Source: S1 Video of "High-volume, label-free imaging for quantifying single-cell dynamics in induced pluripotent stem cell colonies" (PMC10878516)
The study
The authors train neural networks to find and follow individual nuclei, and to detect mitosis, in phase contrast time-lapse images of living human induced pluripotent stem cells (iPSCs), which grow as flat colonies. The training labels came from a line with GFP-tagged histone H2B. The caption does not name the line filmed here; it is probably this one, derived from WTC-11.

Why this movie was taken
It is a representative output of the 3D U-Net, the network that reads consecutive phase contrast frames. These are not camera images: every pixel is coloured by the class the network gave it. Purple, nucleus (not dividing); orange, mitotic nucleus; yellow, daughter nucleus just after division; black, background. Labels can be wrong, and touching nuclei may merge. Single panel; no treatment is stated. Images were taken with a 10x objective, typically every 2 min; the printed clock (h:min) runs from 00:08 to 09:56. Scale bar 100 µm.

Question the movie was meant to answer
Which nuclei does the network label as mitotic or daughter, where and when, and how do the labels and the colonies change over time?

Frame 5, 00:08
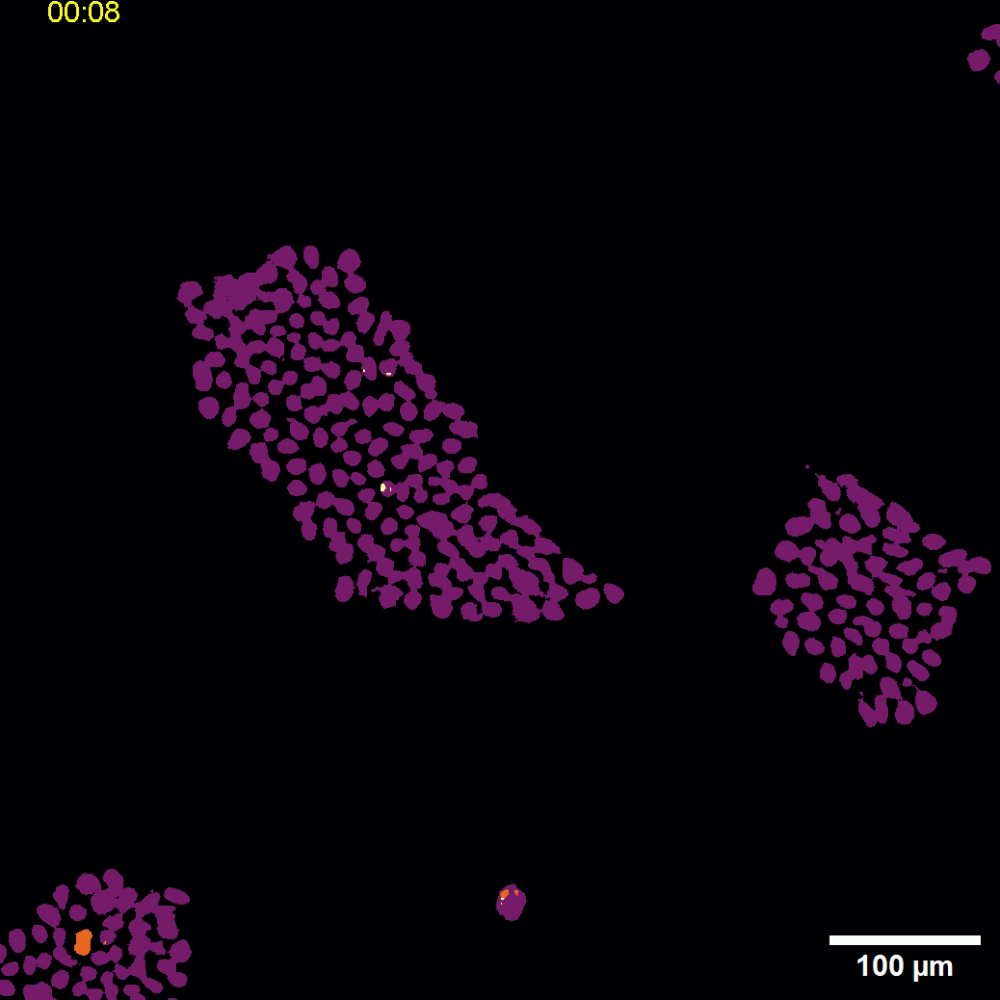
Human iPSCs grow as tightly joined epithelial sheets, and here each nucleus stands for one cell in such a colony. In other work these cells divide roughly once a day or faster, with a short G1 and mitosis lasting about an hour or less. During mitosis the cell rounds up, its chromosomes condense and align, and two sets separate into daughter nuclei that swell back to interphase size. The network infers these stages from phase contrast texture over consecutive frames, so the movie tests whether it can catch brief divisions within a crowd of unsynchronised cells.

At the start nearly all cells are labelled as non-dividing, across one large colony roughly 400 µm long, a smaller neighbour, and colonies cut off by the field edge. Packing is dense enough that many nuclei fuse into chains or patches, so separate cells cannot be counted there. One compact nucleus, inside a partly visible colony, carries a full mitotic label. In the large colony, daughter label covers only specks on a few nuclei; these may be recent daughters re-entering interphase, or misclassified pixels. A solitary body between colonies has mixed labels; phase contrast of the same field shows a rounded, blebbing cell, not debris and not a clear division.

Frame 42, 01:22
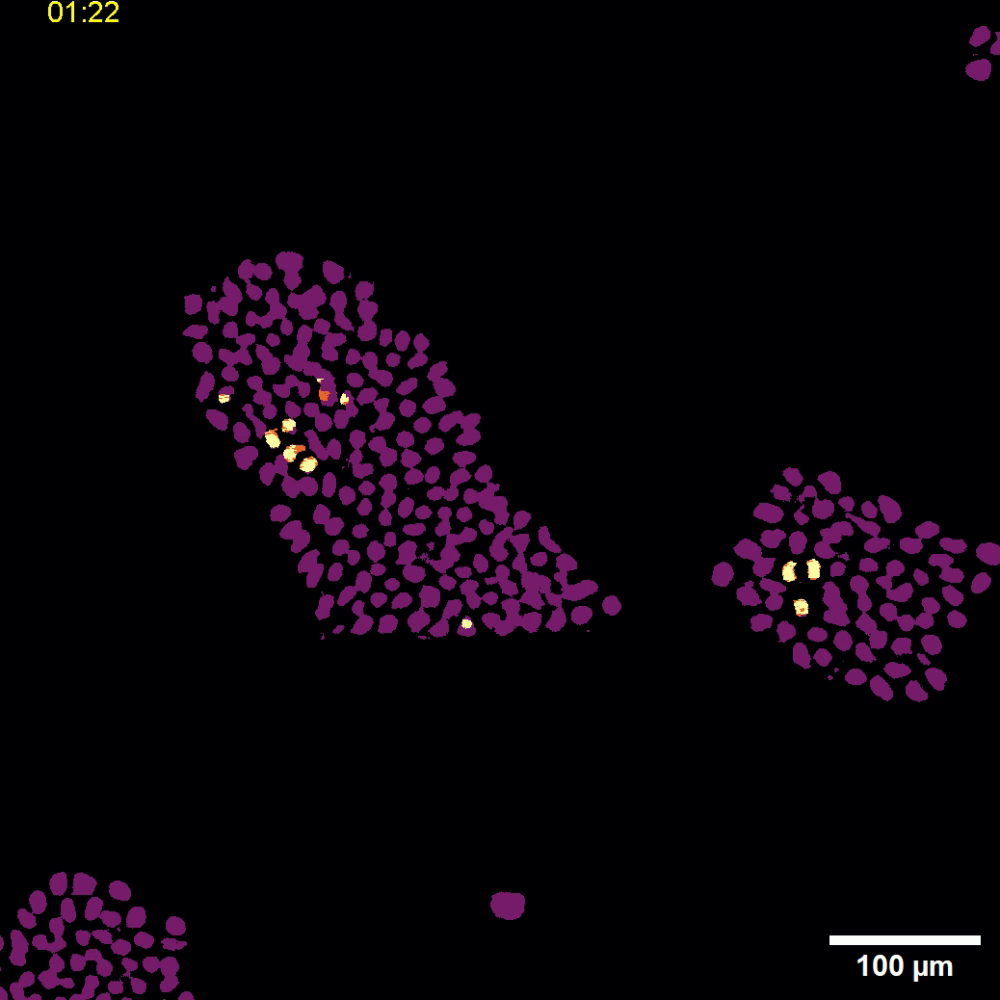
Several iPSCs divide over this interval, in different places and at different times, as expected of a mostly unsynchronised population. The mitotic nucleus in the partly visible colony has split into two daughters by 00:20. In the large colony, a nucleus mitotic at 00:20 is a daughter pair by 00:30, and another follows at 00:58–01:10. The smaller colony pairs at 00:34 and 00:50, then its two next mitotic nuclei give only three labelled daughters, so one was probably missed. Two neighbours in the large colony, fully mitotic from 01:12, give four daughters by 01:22, about 14 µm apart within each pair; the near-synchrony may reflect shared ancestry or chance.

Mitotic label precedes daughters by roughly 10–25 min and daughters revert within about 8 min, so the network probably catches metaphase to telophase, when chromatin contrast is strongest. The upper specks at 00:08 lay beside a nucleus about to divide, so they were probably not recent daughters. The solitary cell reads mitotic at 00:24–00:38, when phase contrast shows it round and bright, yet gives no daughters; its rounding alone may draw the label.

The smaller colony's near margin advances roughly 25 µm. In phase contrast, a thin process from the large colony's tip cell appears to reach it by about 01:20, so the colonies touch while their facing nuclei are still about 60 µm apart.

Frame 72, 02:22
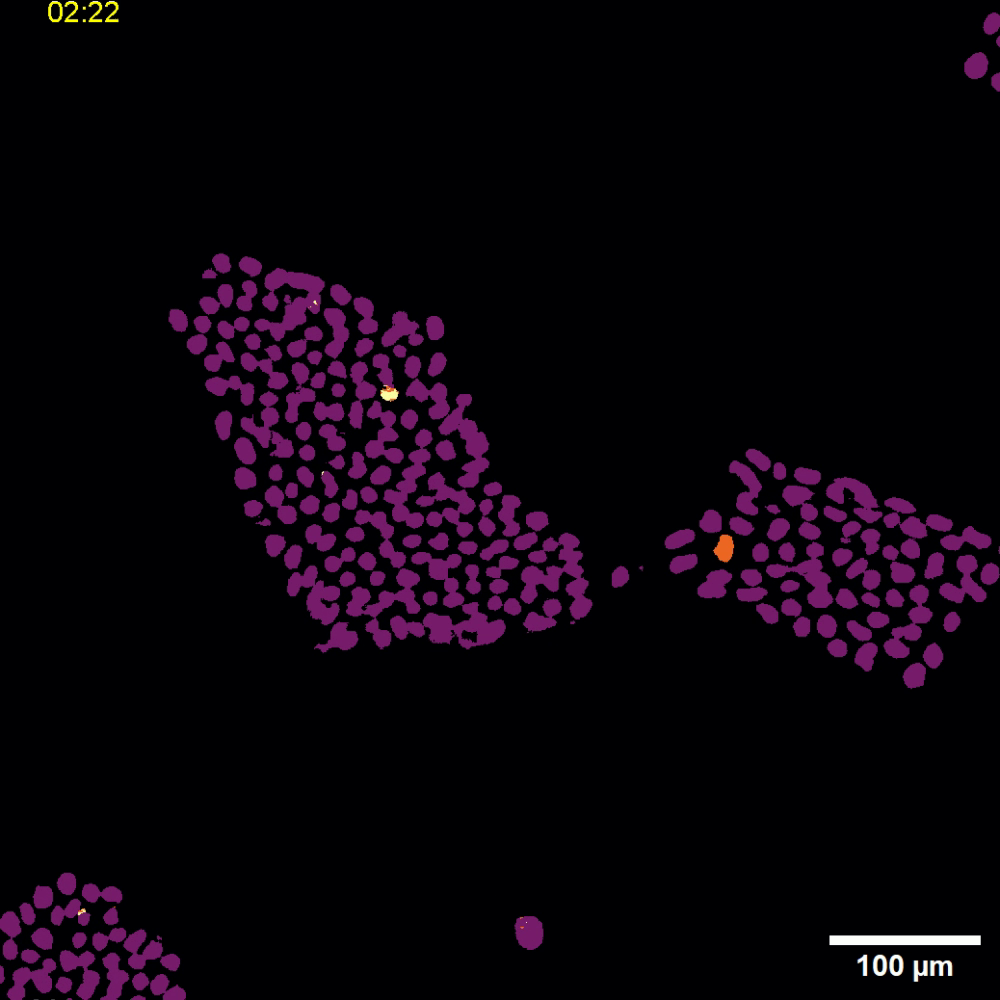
The iPSCs keep dividing one or a few at a time, in the colony interior and at its edge, so no colony-wide synchrony appears. The clearest sequences are one in the smaller colony's interior (mitotic at 01:32, paired by 01:42), then three between 02:02 and 02:12: mid-left and lower margin of the large colony, and upper margin of the smaller one. All the daughters seen at 01:22 read as non-dividing by 01:32, probably as their chromatin decondenses.

Two nuclei, in the smaller and lower-left colonies, stay mitotic across 10 min, consistent with a metaphase hold; the lower-left one is a daughter pair about 16 µm apart by 02:16. Around 02:22 the large colony's newest division shows only one labelled daughter. At the large colony's left margin, daughter label at 01:22 precedes mitotic label at 01:32, so small daughter patches are not reliable evidence of completed division.

The gap between facing nuclei shrinks from roughly 60 to 25 µm, mainly because the smaller colony advances. Phase contrast of the same field shows the thin cell bridge between the colonies shortening and thickening meanwhile, so contact came before the approach. The smaller colony's leading nuclei lie elongated along that direction, suggesting cells spreading and pulling outward.

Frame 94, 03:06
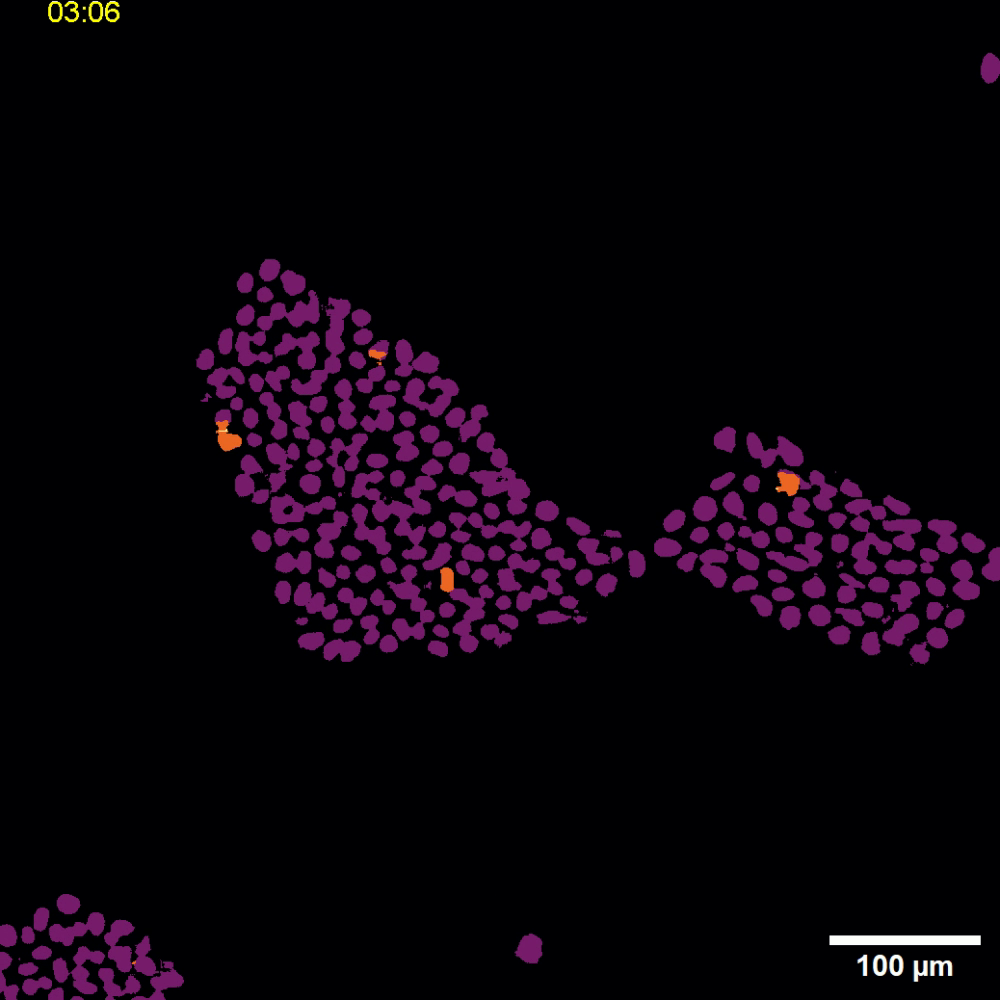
The iPSCs keep entering and leaving mitosis independently, and three in the smaller colony now show a clean metaphase-to-anaphase sequence. The mitotic nucleus from 02:22 becomes a daughter pair about 14 µm apart by 02:28–02:30, supporting the earlier metaphase-hold reading. One near the colony's upper margin, mitotic from 02:28, pairs about 17 µm apart by 02:40, and one near its lower margin is mitotic from 02:44 and paired by 02:58. Two neighbours near the large colony's left margin turn mitotic together by 02:44 and show four daughter patches at 02:54, two of which revert before 02:58. The lower-left colony's mitotic nucleus gains daughter label at its sides at 03:00–03:02, probably anaphase, then loses it before a clear pair is labelled. By 03:06 an interior nucleus of the large colony has stayed mitotic for 8 min, and new mitotic label appears at the margins of both colonies.

The facing nuclei are now only about 6 µm apart; phase contrast of the same field shows the cells already joined here. This time the large colony does most of the advancing: its near corner draws into a point while its upper end shifts inward, suggesting collective migration or tension.

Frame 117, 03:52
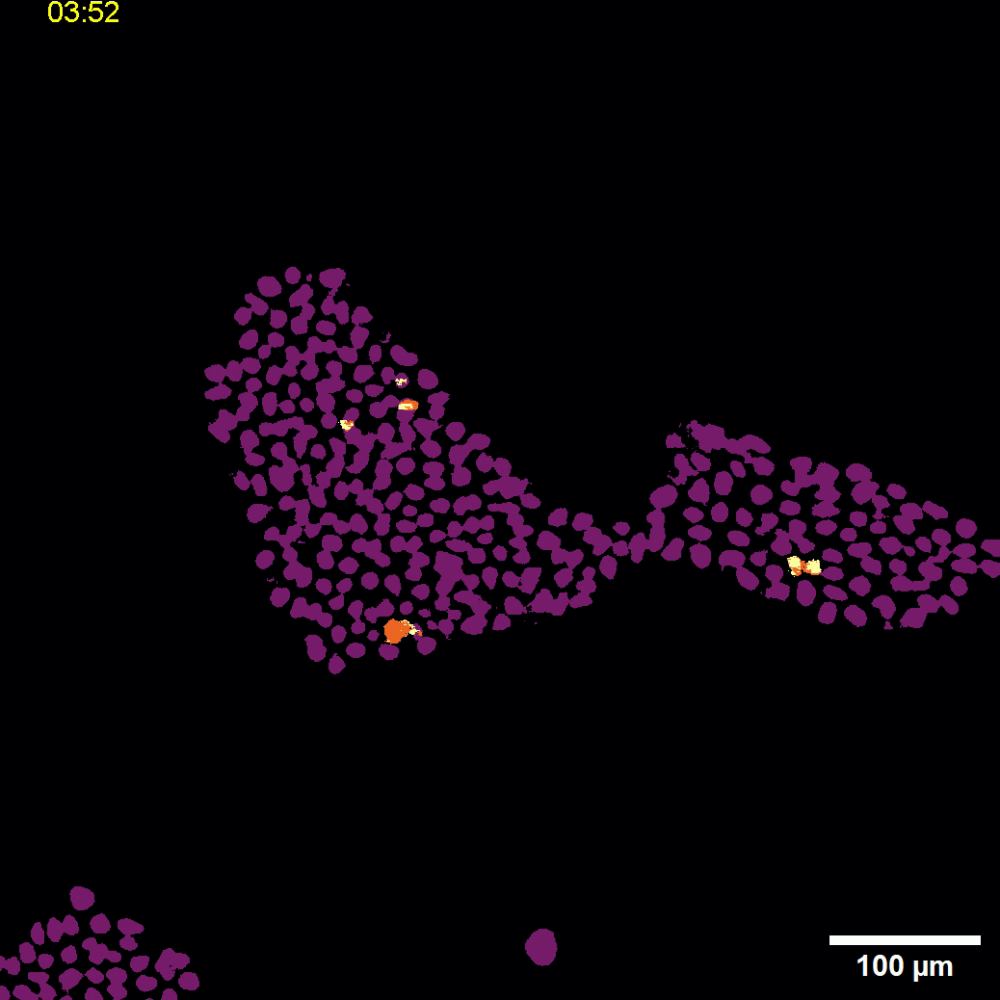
The two iPSC colonies are strengthening their join: nuclei form a nearly continuous chain across the former gap by 03:52. The smaller colony again supplies much of the movement, with its upper near corner shifting about 30 µm toward the large one. Cells there are probably migrating and forming new cadherin contacts, though junctions are not shown.

Division continues at scattered sites. The large colony's interior mitotic nucleus yields daughters by 03:14, its upper-margin nucleus a pair by 03:20, and its left-margin nucleus a pair by 03:22; all revert within about 8 min. In the smaller colony, an upper-margin nucleus mitotic from 03:22 pairs by 03:34, and another, mitotic at 03:44, becomes daughters by 03:52. Near the large colony's tip, a nucleus mitotic from 03:18 has daughter label on one side by 03:32 beside a shrinking mitotic remnant, so it probably divided with only one daughter caught. At the lower margin, daughter label persists beside a still-mitotic nucleus, suggesting a dividing neighbour or misclassification rather than that nucleus's progeny.

The colony at the field corner drops out of view by about 03:30, as its edge retracts.

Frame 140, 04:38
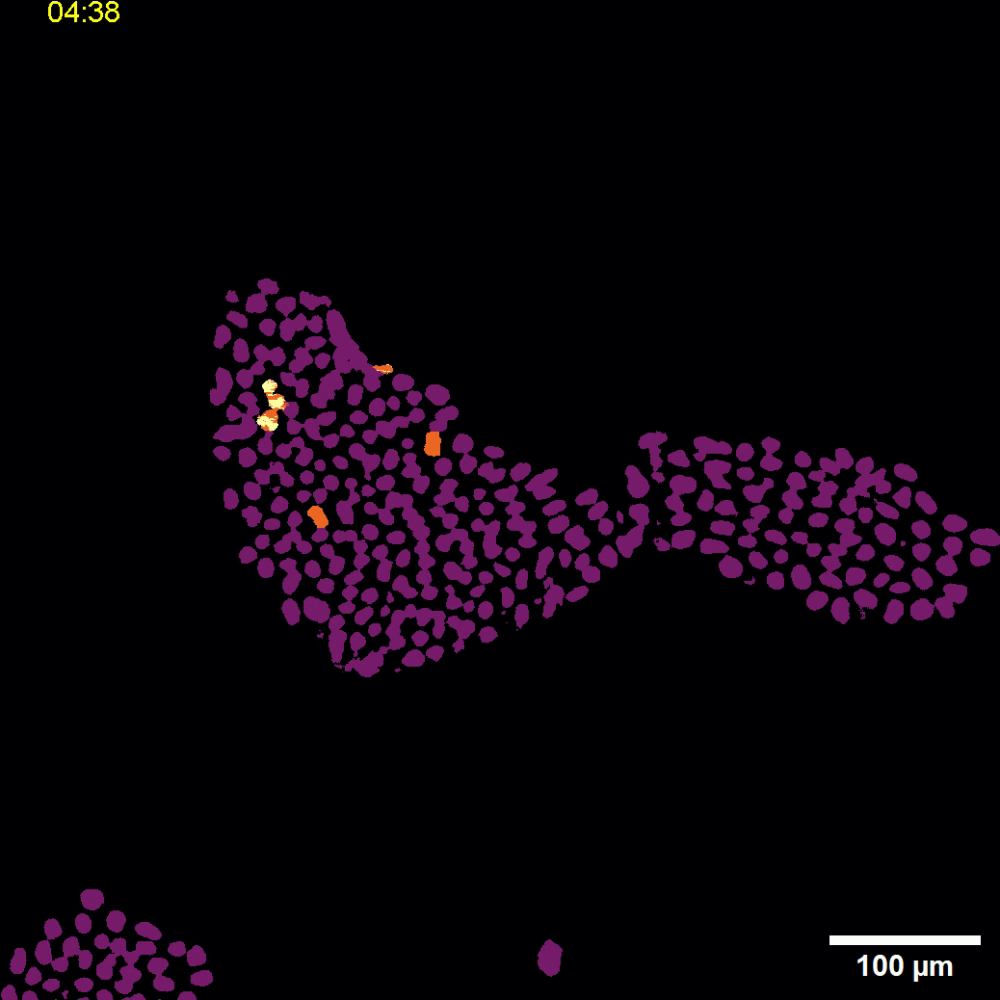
The two iPSC colonies are consolidating their junction. The one-nucleus-wide link of 03:52 becomes about three nuclei deep, and the smaller colony's upper near corner advances a further 20 µm. Such filling-in fits cells crawling and making new cell-cell contacts at the concave edges. The large colony's upper margin facing the smaller one now also dents inward, with nuclei stretched along it; phase contrast of the same field shows a smooth, bright margin there, as expected if the edge is under contractile tension.

All newly labelled divisions lie in the large colony; the smaller one shows none after its 03:52 daughters revert, a lull that small numbers could explain. The lower-margin nucleus from 03:52 becomes a daughter pair about 16 µm apart by 03:56, while a second nucleus there is mitotic at 04:18–04:22 without daughters. Two left-side nuclei turn mitotic together by 04:08; the interior one has flanking daughters by 04:16, the marginal one daughter label by 04:22. Near the upper left, two mitotic patches at 04:30 become three daughters by 04:38, so one was probably missed or merged. A nucleus at the upper margin stays mitotic from 04:30, consistent with metaphase.

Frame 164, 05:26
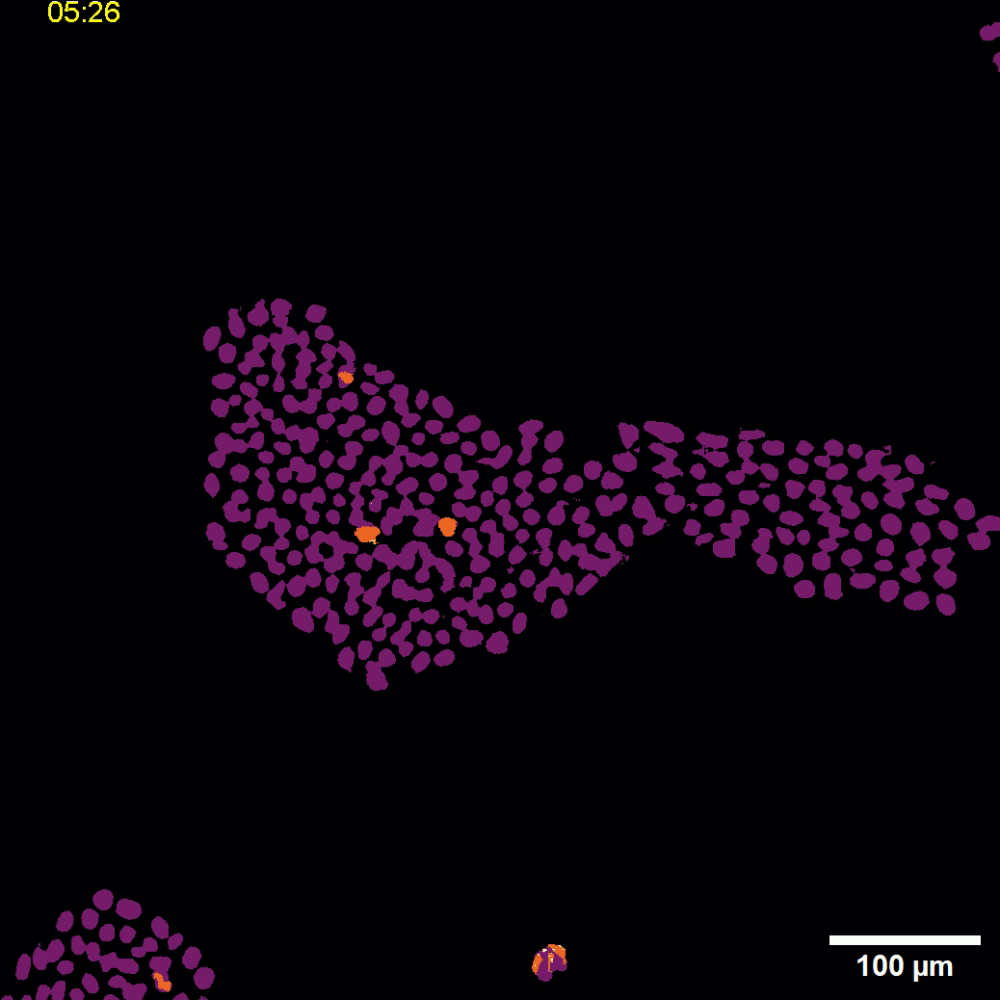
The two iPSC colonies now behave more like one sheet: their junction roughly doubles in width to about 65 µm, while the smaller colony's upper near corner advances another 15 µm or so. The large colony's upper margin also straightens and its stretched nuclei disappear, as expected if edge tension and cell crawling are smoothing concave borders.

Divisions occur on both sides of the junction, so the smaller colony's lull was temporary. Two of its nuclei are mitotic at 05:02; the interior one is paired, about 15 µm apart, by 05:10, while the lower-margin one stays mitotic, then shows only one daughter patch at 05:18. In the large colony, the upper interior nucleus pairs by 04:46, two left-side neighbours divide minutes apart around 04:54, and another pairs at 05:10. The thin upper-margin patch vanishes without daughters, probably a mislabel.

By 05:26 two interior nuclei are mitotic. The solitary cell gains mixed labels from 05:12 as its outline changes from round to notched; no daughter pair is labelled, so an abnormal or unresolved division remains possible. The colony that left the field corner around 03:30 returns from about 04:54, by spreading or migration.

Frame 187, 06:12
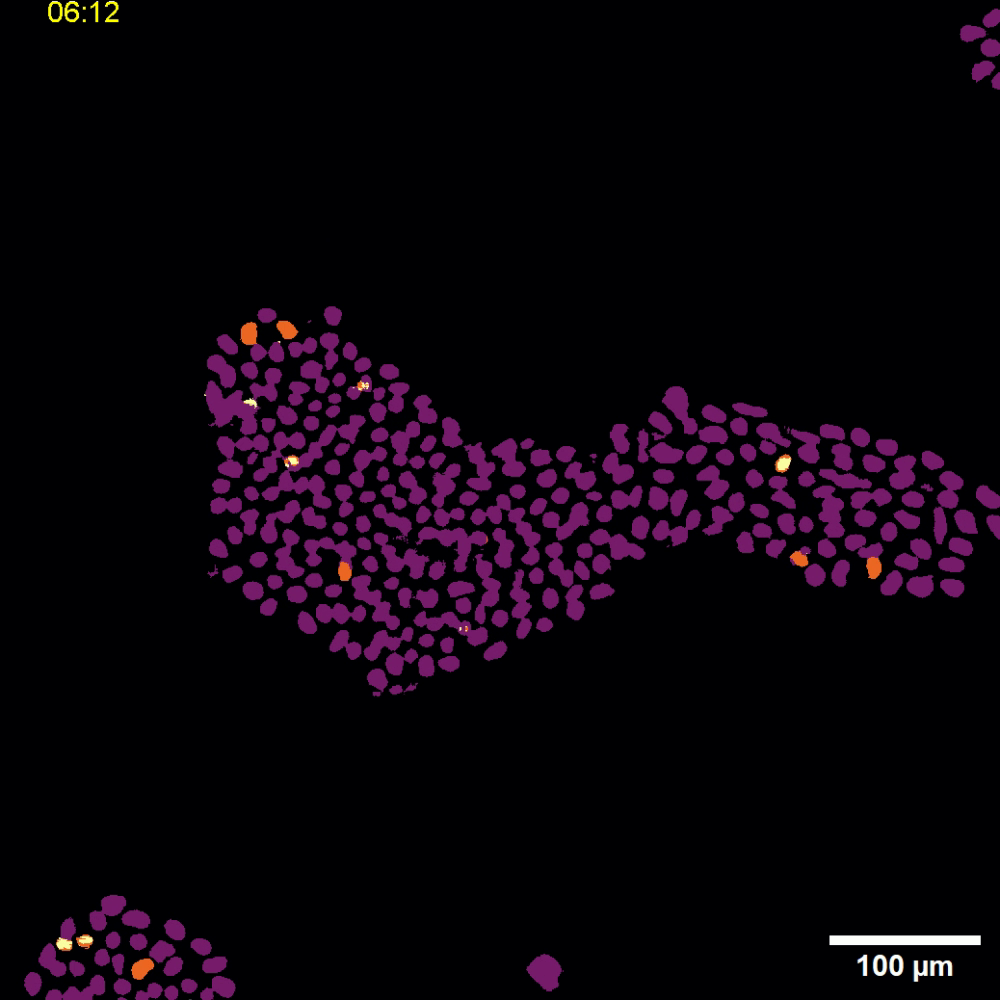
The iPSCs continue dividing as individuals, with at least seven pairs caught across the joined sheet and the lower-left colony. Two neighbours at the large colony's left side turn mitotic together at 05:34; one shows daughter label flanking a mitotic centre by 05:42, and both have divided by 05:48. That intermediate fits chromosomes separating in anaphase. At 06:04 another large-colony pair still has mitotic label between its daughters.

The two interior nuclei from 05:26 each gain one daughter patch at 05:28–05:32 and then lose their labels, so both probably divided with a sister missed. A single daughter patch in the smaller colony at 06:12 likewise lacks a partner. Two mitotic nuclei at the large colony's upper end persist from 06:04.

The junction's borders smooth as its notches fill, but it widens little. Beside it, a marginal nucleus of the smaller colony moves outward roughly 20 µm, probably a cell crawling onto open substrate. The solitary cell reads as non-dividing from 05:36, with a broad, notched outline but no labelled daughters. The returned colony advances another 10 µm or so.

